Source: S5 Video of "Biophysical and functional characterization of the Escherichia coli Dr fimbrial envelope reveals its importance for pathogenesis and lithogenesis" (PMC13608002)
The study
The authors examine how Dr fimbriae, thin protein fibres on the surface of some uropathogenic Escherichia coli, affect the properties of the bacterial surface, including contact with kidney stone minerals. They use the laboratory strain AAEC191A, which lacks type 1 fimbriae, carrying either a plasmid for Dr fimbriae (Dr+) or the parental control plasmid (Dr−).

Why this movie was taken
It is a comparison set for another movie, of Dr+ bacteria with calcium oxalate. Live bacteria are in artificial urine, pH 5.7, apparently by phase contrast; no fluorescent marker is mentioned. Labelled panels: top left, Dr+ with hydroxyapatite; top right, Dr− with calcium oxalate monohydrate; bottom left, Dr− with hydroxyapatite; bottom right, no added mineral, split into Dr+ (left half) and Dr− (right half). The text describes such cultures at about 2 h, but the exact age, frame interval and playback speed are not given here. No clock is printed. Scale bars 50 µm; none is visible in the bottom right panel.

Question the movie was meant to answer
How are the bacteria and any mineral particles arranged, and how do they move, in each condition?

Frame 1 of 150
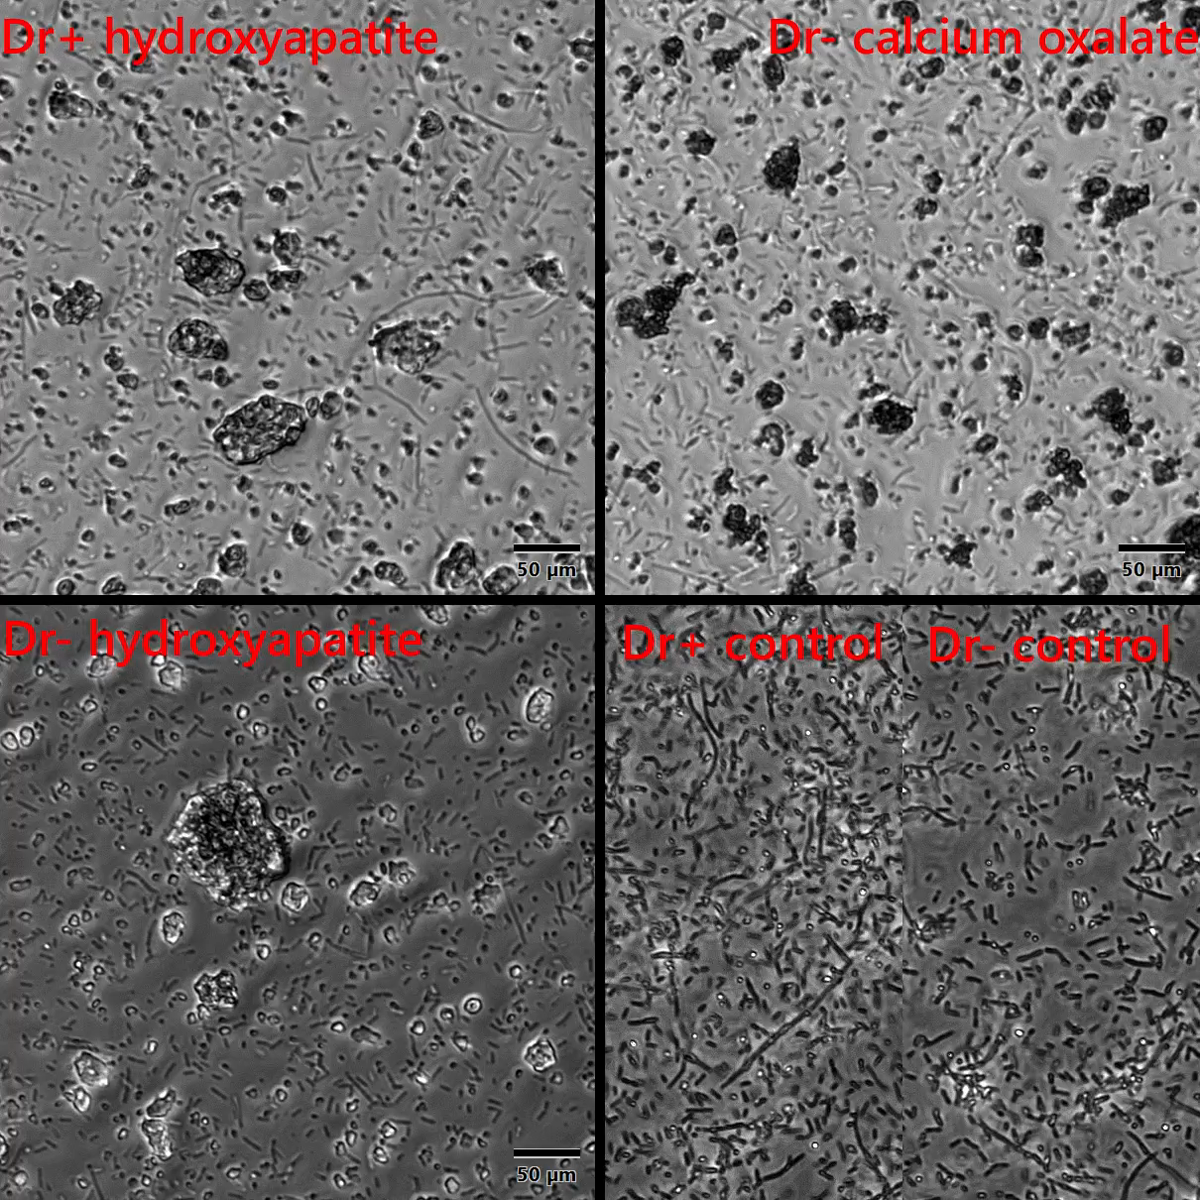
This system is live *E. coli* meeting stone minerals in acidic artificial urine. Dr fimbriae are thin protein fibres, far too fine to resolve here; in other work they bind host receptors such as CD55 and are assembled through the outer membrane by a chaperone–usher pathway. Because AAEC191A lacks type 1 fimbriae, comparing Dr+ with Dr− tests what Dr fimbriae add to the cell surface. Attachment to mineral would depend on surface charge, hydrophobicity and fibre contacts, and should show as cells that stay with a particle, while free cells drift, jiggle or swim.

At this moment most bacteria are dispersed as single rods or short pairs in every condition. Hydroxyapatite forms grains and rough aggregates, the largest tens of micrometres across, and calcium oxalate forms compact dark clumps; with either mineral, many rods lie in the fluid between particles, and no thick bacterial coat is evident. Small grains resemble end-on cells, so sparse attachment cannot be excluded. Without mineral, both strains include loose groups of cells, so some crowding needs neither mineral nor Dr fimbriae. Some very long threads, clearest in the Dr+ samples, are probably cells that grew without dividing, or end-to-end chains. One still cannot show motility or binding.

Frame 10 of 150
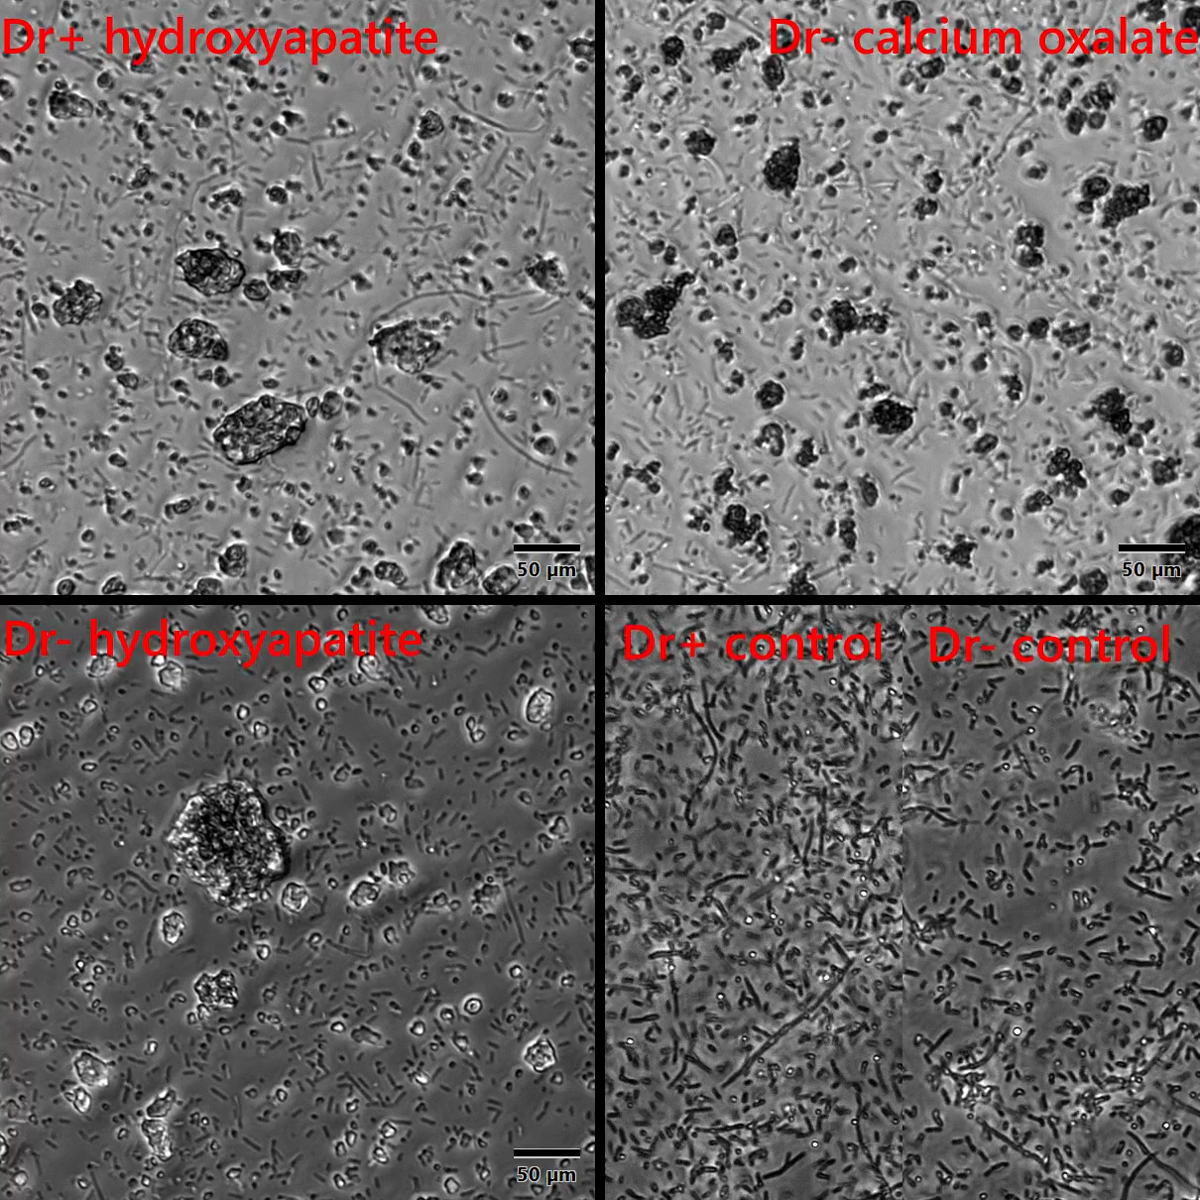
The free bacteria are being reshuffled while the mineral stays put, but not equally in every culture. Without mineral, the Dr+ rods change position and angle most, whereas many Dr− rods turn or wobble within the same place. Between particles, the Dr− rods with calcium oxalate rearrange strongly, the Dr+ rods with hydroxyapatite do so moderately, and the Dr− rods with hydroxyapatite barely move on. The same strain is therefore mobile in one sample and nearly still in another, so how close the imaged cells lie to the glass, or sampling, could matter as much as Dr fimbriae. With no shared direction among the cells, bulk flow is unlikely. Brownian jostling, perhaps with some swimming, could account for the shifts, but no sustained run is evident.

The long Dr+ threads barely move, as expected for long bodies, whose drag slows rotation steeply with length; contact with the glass could also hold them. The loose group among the Dr− control cells also persists. Hydroxyapatite aggregates and calcium oxalate clumps keep their places and outlines, and neither mineral visibly gathers more bacteria, although a few firmly attached cells could be missed.

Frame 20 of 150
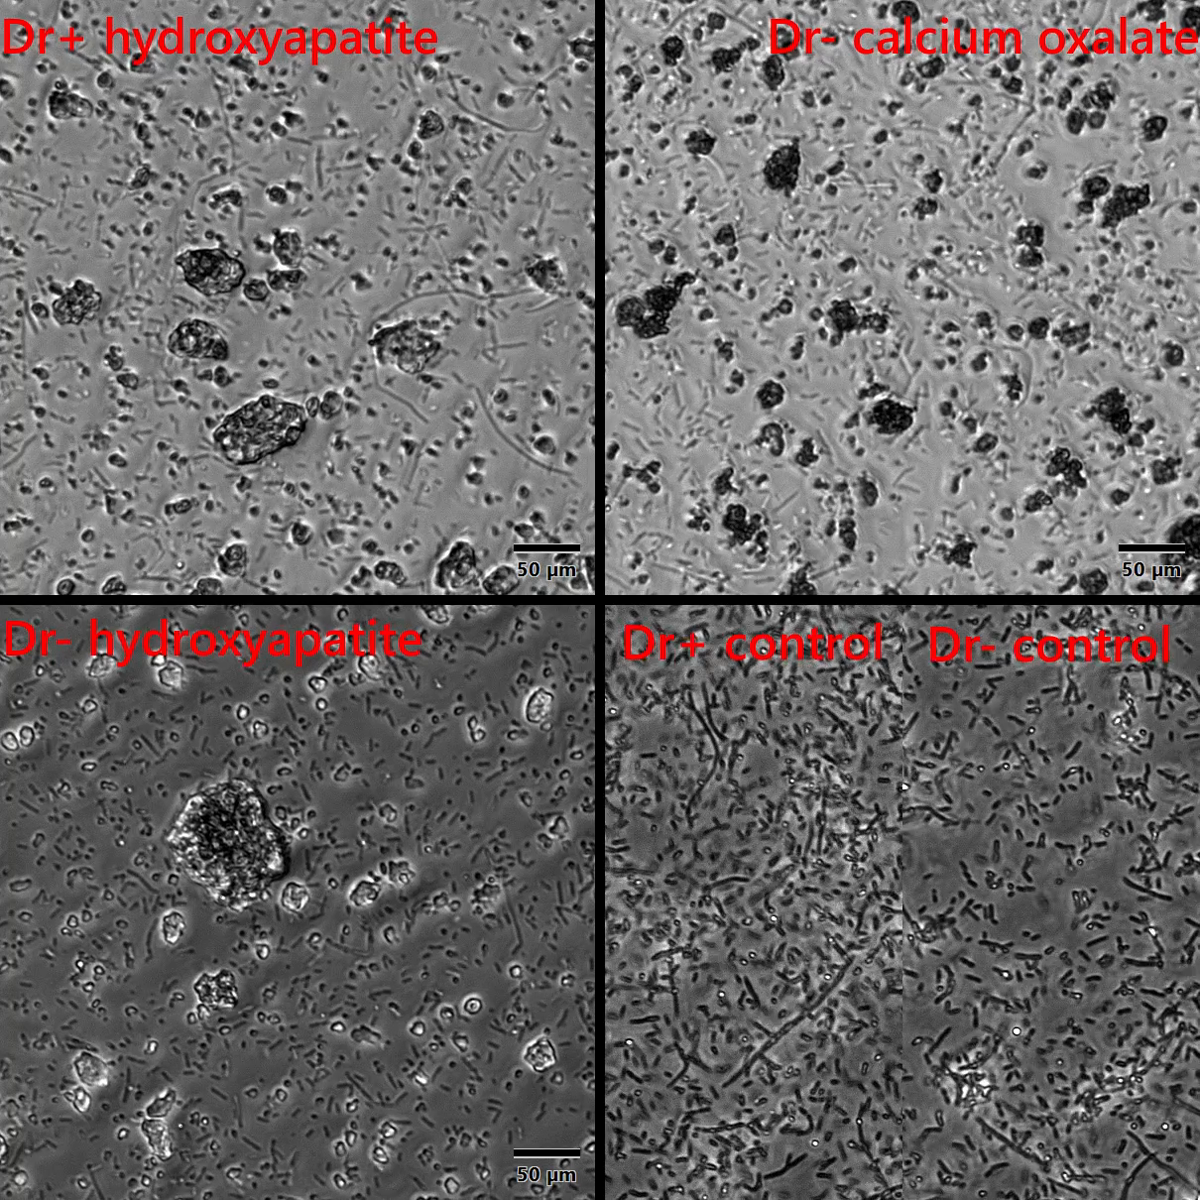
Without mineral, neither strain builds a fixed mat, but the Dr+ rods change places more than the Dr− rods, many of which tilt or wobble where they lie. Movements have no common direction, which fits Brownian jostling; weak swimming remains possible. In the Dr− control, the loose upper group changes shape and more of it comes into view while the lower one stays together, so the upper cells are probably only loosely held, although movement through focus could contribute.

Near the top of the Dr+ control, two thread-like cells that already lay close together draw nearer at their lower ends, and with short rods beside them they make a Y-shaped arrangement, while the longest, diagonal thread stays in place. This qualifies my earlier remark that Dr+ threads barely move: some are free to pivot. Long threads also occur in the Dr− control, so elongation does not require Dr fimbriae.

Hydroxyapatite and calcium oxalate particles hold their positions, and no new bacterial coat forms on them.

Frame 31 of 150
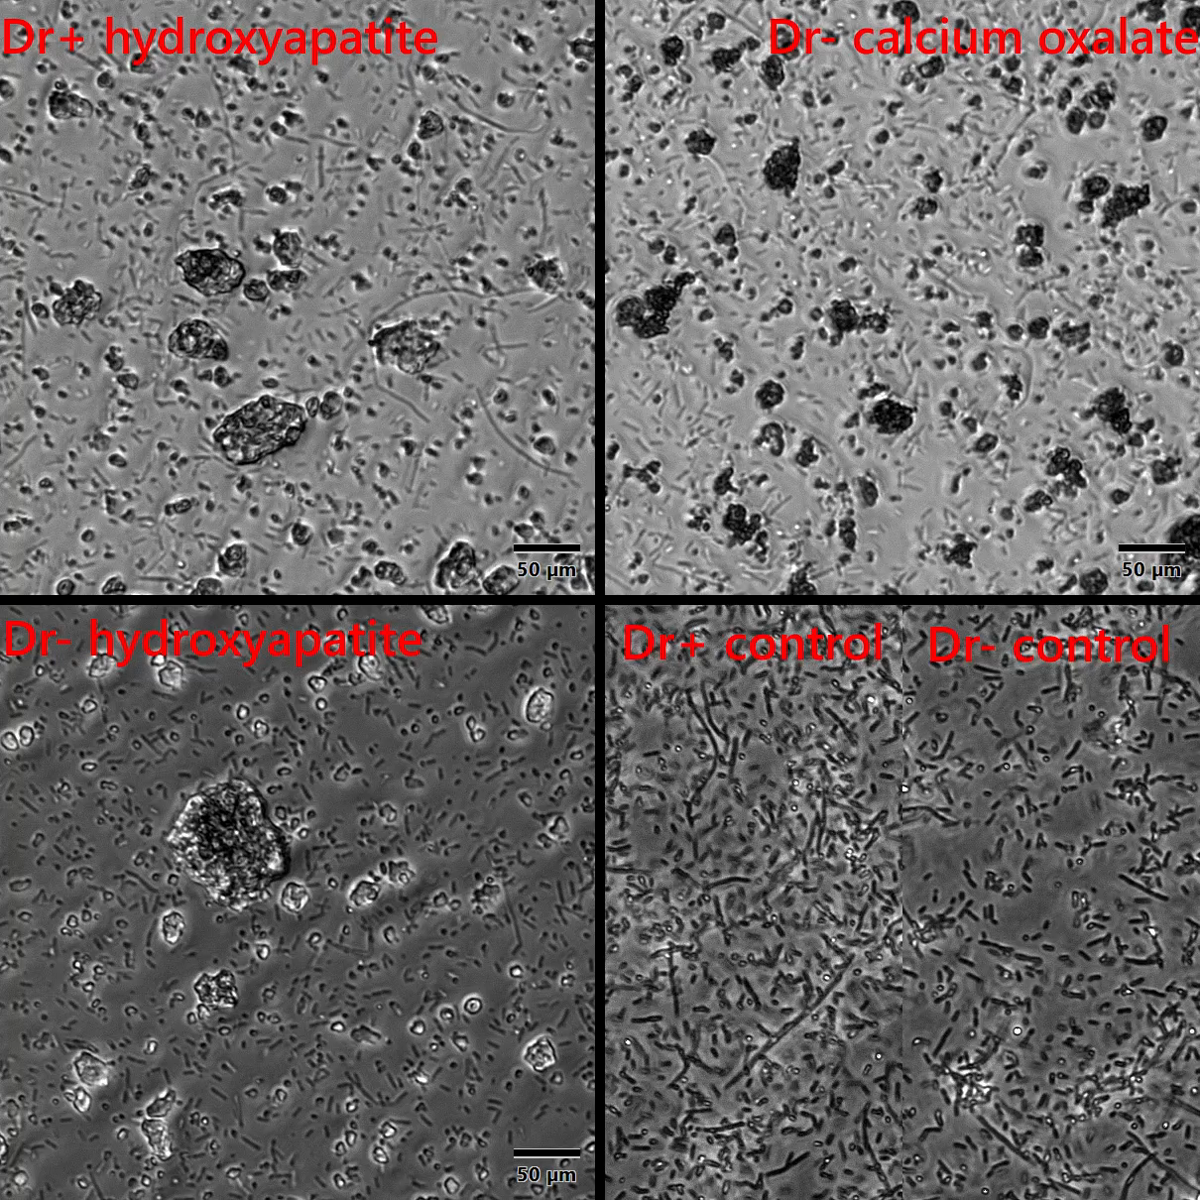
The mineral-free cultures keep reshuffling at cell scale, more in Dr+ than in Dr−, while the mineral particles keep their layout. In the Dr+ control, the Y-shaped arrangement of thread-like cells persists, so its members may be touching or lightly held, although simple overlap could look the same. The long diagonal thread drifts very slowly, its lower end shifting by only a small fraction of a rod length. My statement that it stays in place therefore needs softening: it is slow rather than firmly fixed, probably because drag on so long a body is high.

In the Dr− control, the lower group stays put while the upper one becomes a little less distinct, most simply by shifting through focus. Individual rods turn and shift without sustained runs, which still favours Brownian motion over vigorous swimming. Neither hydroxyapatite with either strain nor calcium oxalate with Dr− cells visibly gathers bacteria.

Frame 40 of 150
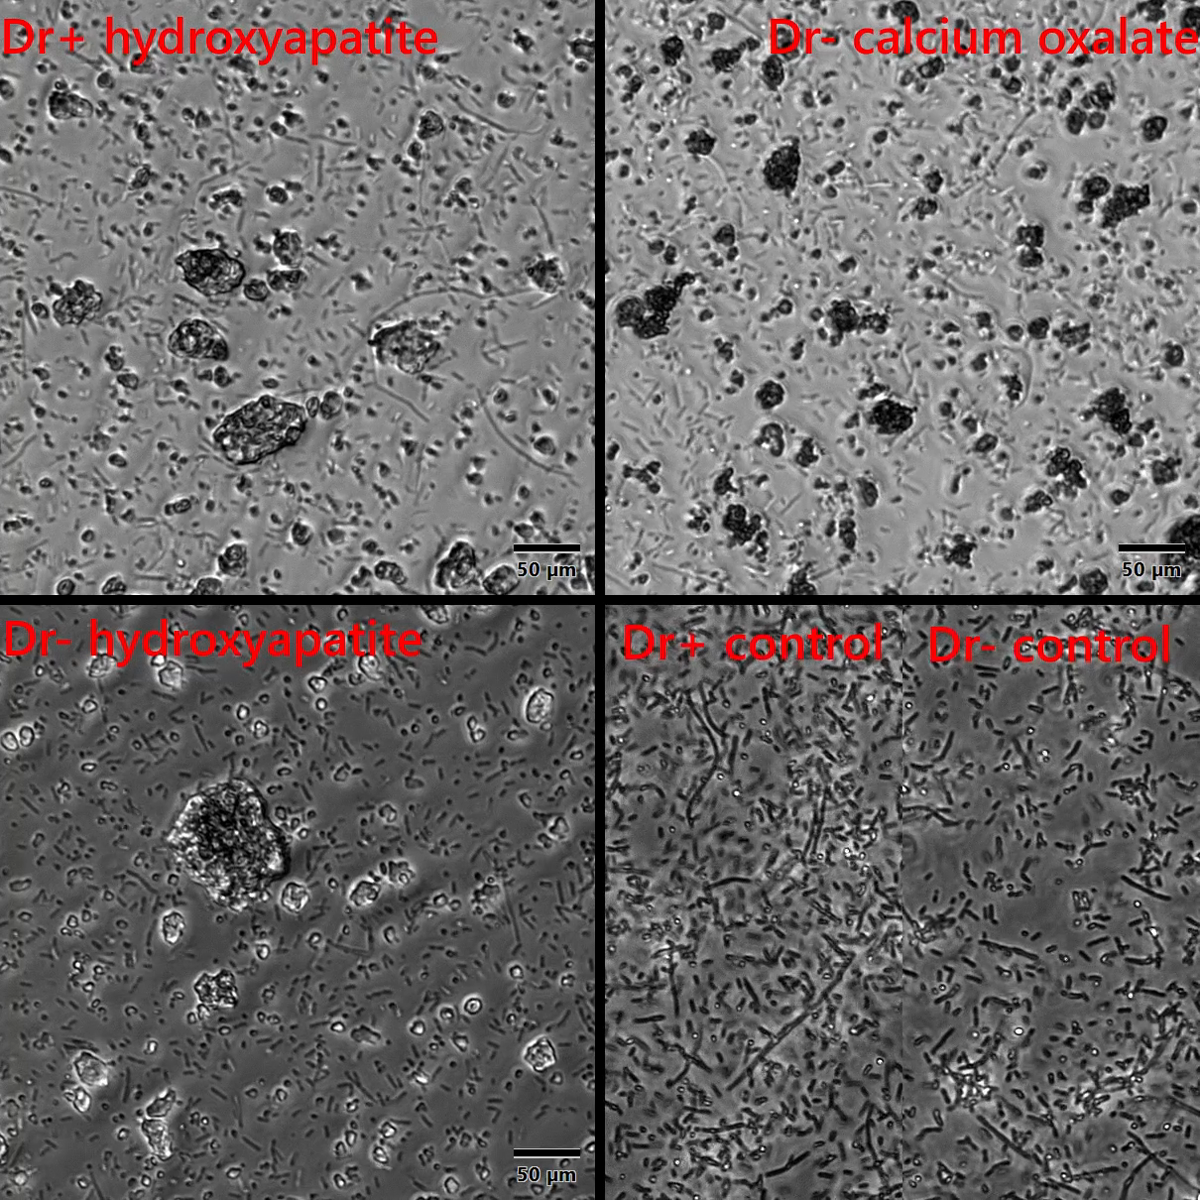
Without mineral, both strains keep making small movements instead of building a stable network. In the Dr+ control, the lower end of the long diagonal thread continues its slow drift in the same sense as before and by a similarly tiny amount, with no reversal, as one would expect of a high-drag body that is free or only lightly held. The Y-shaped group still holds together but its members have shifted in angle, so any contact between them is flexible. Nearby, two parallel threads that have lain near each other since the start come closer along their lower halves and become more distinct. Chance drift or weak contact could bring them together, and one approach cannot tell these apart.

In the Dr− control, the upper group dims slightly while the lower one persists, so at most some cells are durably held together. Short rods still turn and shift without clear runs. Hydroxyapatite with either strain, and calcium oxalate with Dr− cells, keep their layout without visible bacterial accumulation.

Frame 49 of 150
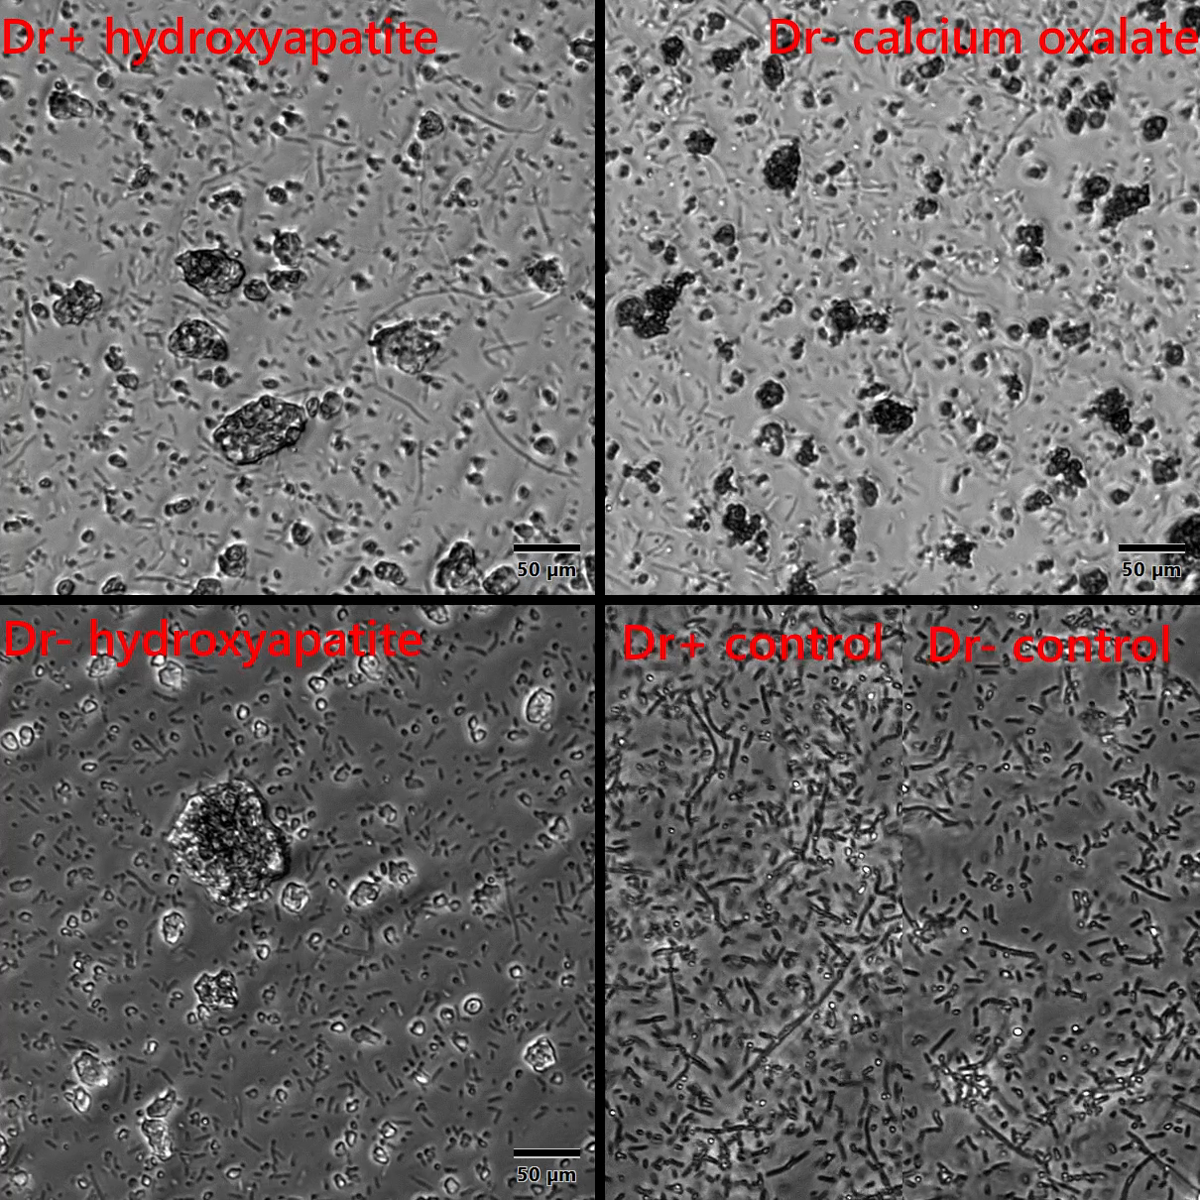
Without mineral, the Dr+ threads keep meeting and shifting without locking into a network. The two side-by-side threads draw still closer, so that by the end of the interval they overlap or touch along part of their length. That is why they are harder to see as a pair: they have come together rather than parted. Whether they adhere or merely lie across each other cannot be told from this. The Y-shaped group keeps its place and the long diagonal thread continues its very slow drift, while short rods around them shift without clear runs.

In the Dr− control, the upper group stays at its site as a blurred, grainy cluster of short rods, neither dispersing nor clearly growing. A loosely held cluster lying partly out of focus explains its changing clarity better than cells separating. The lower group stays in place throughout. Neither strain with hydroxyapatite, nor Dr− cells with calcium oxalate, shows visible bacterial build-up on the particles.

